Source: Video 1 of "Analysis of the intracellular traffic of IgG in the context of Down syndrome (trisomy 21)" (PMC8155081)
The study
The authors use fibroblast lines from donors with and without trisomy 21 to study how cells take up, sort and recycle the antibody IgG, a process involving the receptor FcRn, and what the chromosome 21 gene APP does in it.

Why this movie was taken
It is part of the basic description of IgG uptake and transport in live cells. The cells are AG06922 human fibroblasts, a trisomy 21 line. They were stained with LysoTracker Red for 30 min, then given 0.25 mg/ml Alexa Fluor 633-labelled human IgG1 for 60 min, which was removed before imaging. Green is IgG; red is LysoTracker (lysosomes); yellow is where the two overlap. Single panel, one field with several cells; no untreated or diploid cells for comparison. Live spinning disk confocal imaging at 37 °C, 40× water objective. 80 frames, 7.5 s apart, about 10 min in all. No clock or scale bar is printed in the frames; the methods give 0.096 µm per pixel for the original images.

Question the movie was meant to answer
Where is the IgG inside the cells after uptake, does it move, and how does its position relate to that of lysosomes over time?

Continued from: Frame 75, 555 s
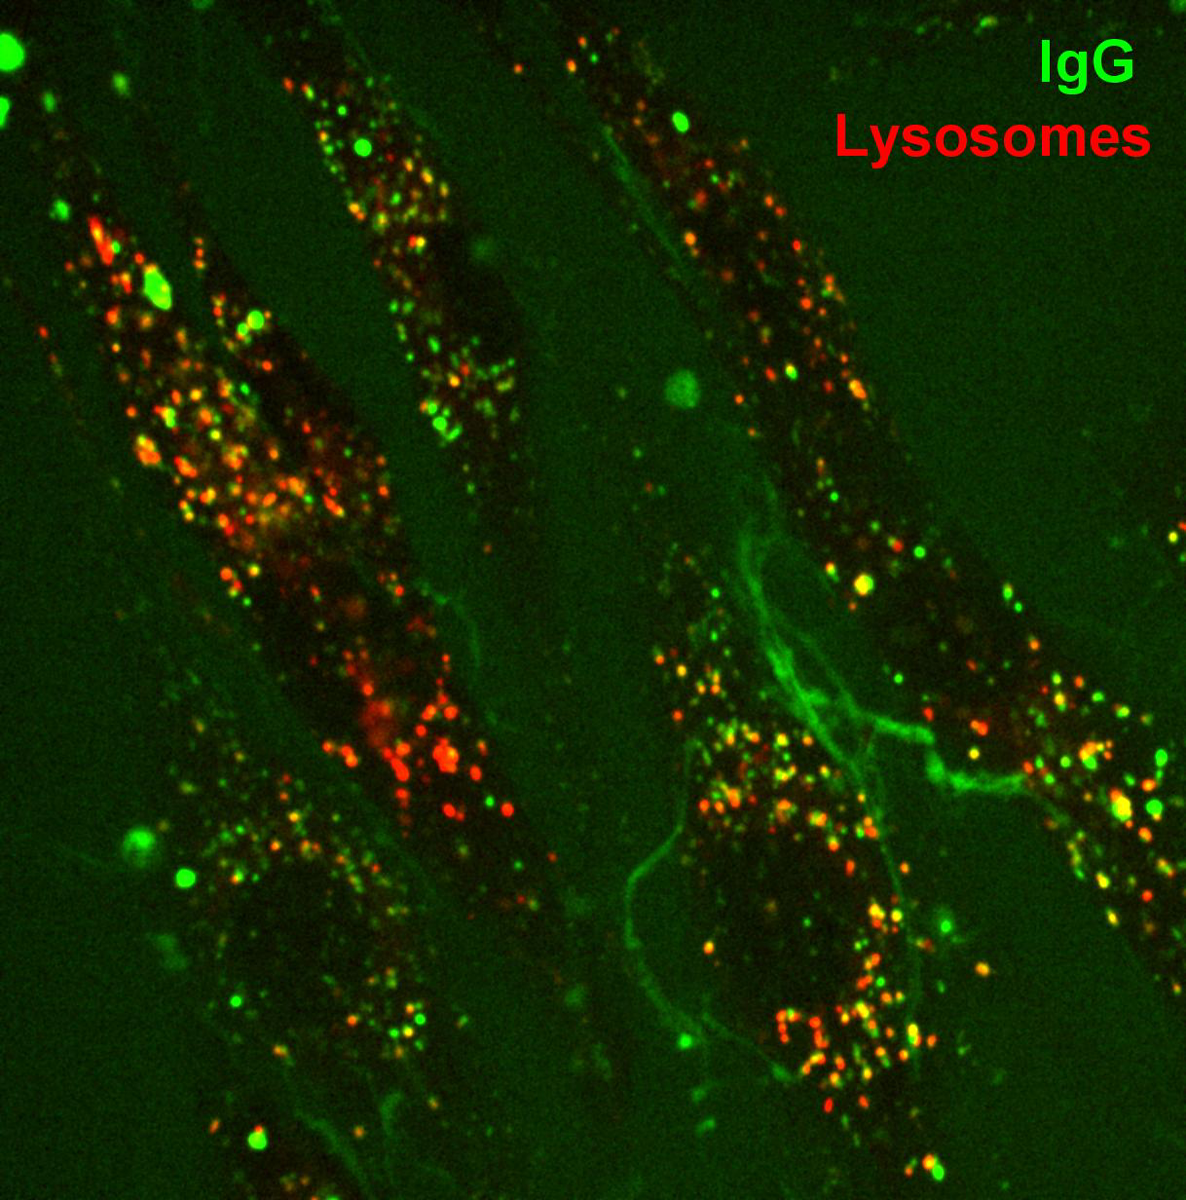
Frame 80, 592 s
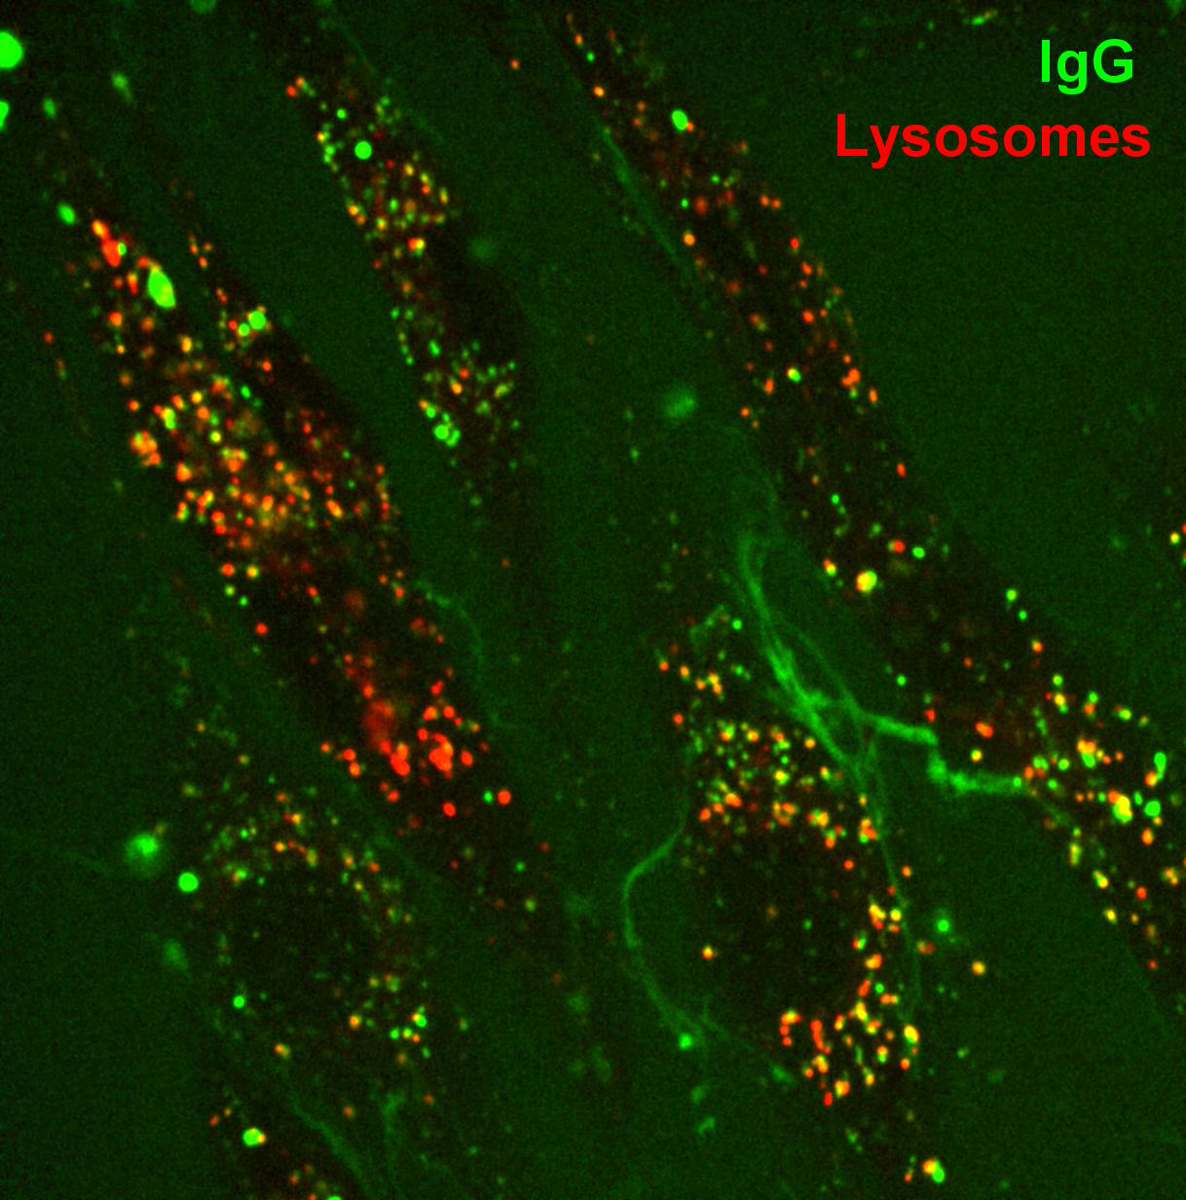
The LysoTracker-rich fibroblast gives the clearest single-organelle run of the movie. An acidic organelle travels along the nuclear margin between 555 and 570 s, passes an IgG punctum without taking it along, and then almost stops. Its speed, roughly 0.3 to 0.4 µm/s if the published pixel size applies, and its abrupt start and stop fit motor-driven transport on a microtubule.

At the arm's tip, the elongated acidic body shows two touching lobes by 578 s, which favours organelles pressed together over complete fusion. It creeps slightly toward the nucleus while the large IgG body beside it barely moves and acidic organelles lie along that body's edge. Beyond the nucleus, the rod-shaped acidic body persists, and an IgG punctum and an acidic organelle stay side by side, each keeping its own label.

In the long neighbour, acidic organelles spread farther along the edge. In the cell beside the strands, a short IgG-positive line at one end persists, perhaps a recycling tubule or aligned puncta.

Over ten minutes, organelles repeatedly change neighbours, but no conversion of IgG-only carriers into acidic ones is resolved.

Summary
Fibroblasts probably take up IgG in fluid, then sort it through acidifying endosomes. FcRn can return bound IgG to the surface, while the rest goes to lysosomes. At 0 s, after an hour of loading, the cells already hold IgG-only, mixed and IgG-poor acidic compartments, and all three classes are still present at 592 s. Position changes much faster than cargo. Acidic organelles in the long neighbour spread and bunch along its edge (52–90, 195 and 405 s), and in the LysoTracker-rich cell one runs along the nuclear margin (555–570 s), both probably on microtubules. Some acidic contacts in that cell loosen (262 s), but a clump at the arm's margin lasts from 368 s and a rod-shaped body beyond the nucleus from 412 s, both to the end; the rod may be joined lysosomes. Cell mechanics adds to this: the arm draws in until about 135 s, carrying organelles with it. Its middle then relaxes, so that by 330 s the large IgG body has recovered most of its displacement, but its tip never returns and creeps farther in after 330 s. No fusion or IgG delivery is resolved.

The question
The movie answers this partly. IgG lies mainly in discrete puncta around the nuclear regions, some sharing signal with LysoTracker and others not (0 and 592 s). Its carriers move: they jostle, gather and separate, though few can be followed far. Beside a nucleus, one IgG punctum stays against an acidic organelle from about 315 to 532 s, then leaves without visible transfer. At the mixed end of the LysoTracker-rich cell, the share of acidic area that also carries IgG rises from about 36% at 0 s to 58% by 52 s and then stays near 50–60%; as more organelles also come into view during that minute, focus or crowding may explain the rise. In the acidic cluster it stays near 6–12%. One optical plane cannot separate contact from delivery, LysoTracker reports acidity, and recycling or a trisomy effect cannot be judged here.

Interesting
One fibroblast keeps IgG-poor acidic organelles at one end of its nucleus and mixed ones at the other for ten minutes. These may be functionally distinct lysosomes, or this end may degrade IgG faster or receive less. The pattern is clear, but comes from one cell. LAMP1 staining, protease inhibitors and a longer chase would test it.

Large IgG bodies, such as the one in the retracting arm, stay intact with little LysoTracker signal of their own, although small acidic organelles lie against them. They could be enlarged early endosomes, macropinosomes or surface aggregates; riding with the arm shows attachment, not internalisation. I am unsure. Quenching surface fluorescence, EEA1 and dextran labelling, and APP knockdown would distinguish these.

The arm's retraction displaces many organelles together, and as its tip and middle later approach each other, acidic organelles between them draw into one elongated body (by about 450 s). Cell contraction may therefore produce encounters that look like transport. I am fairly confident of the shared displacement, but not of its effect on sorting. Blebbistatin and nocodazole, with a membrane marker and cargo tracking, would separate contraction from microtubule transport.

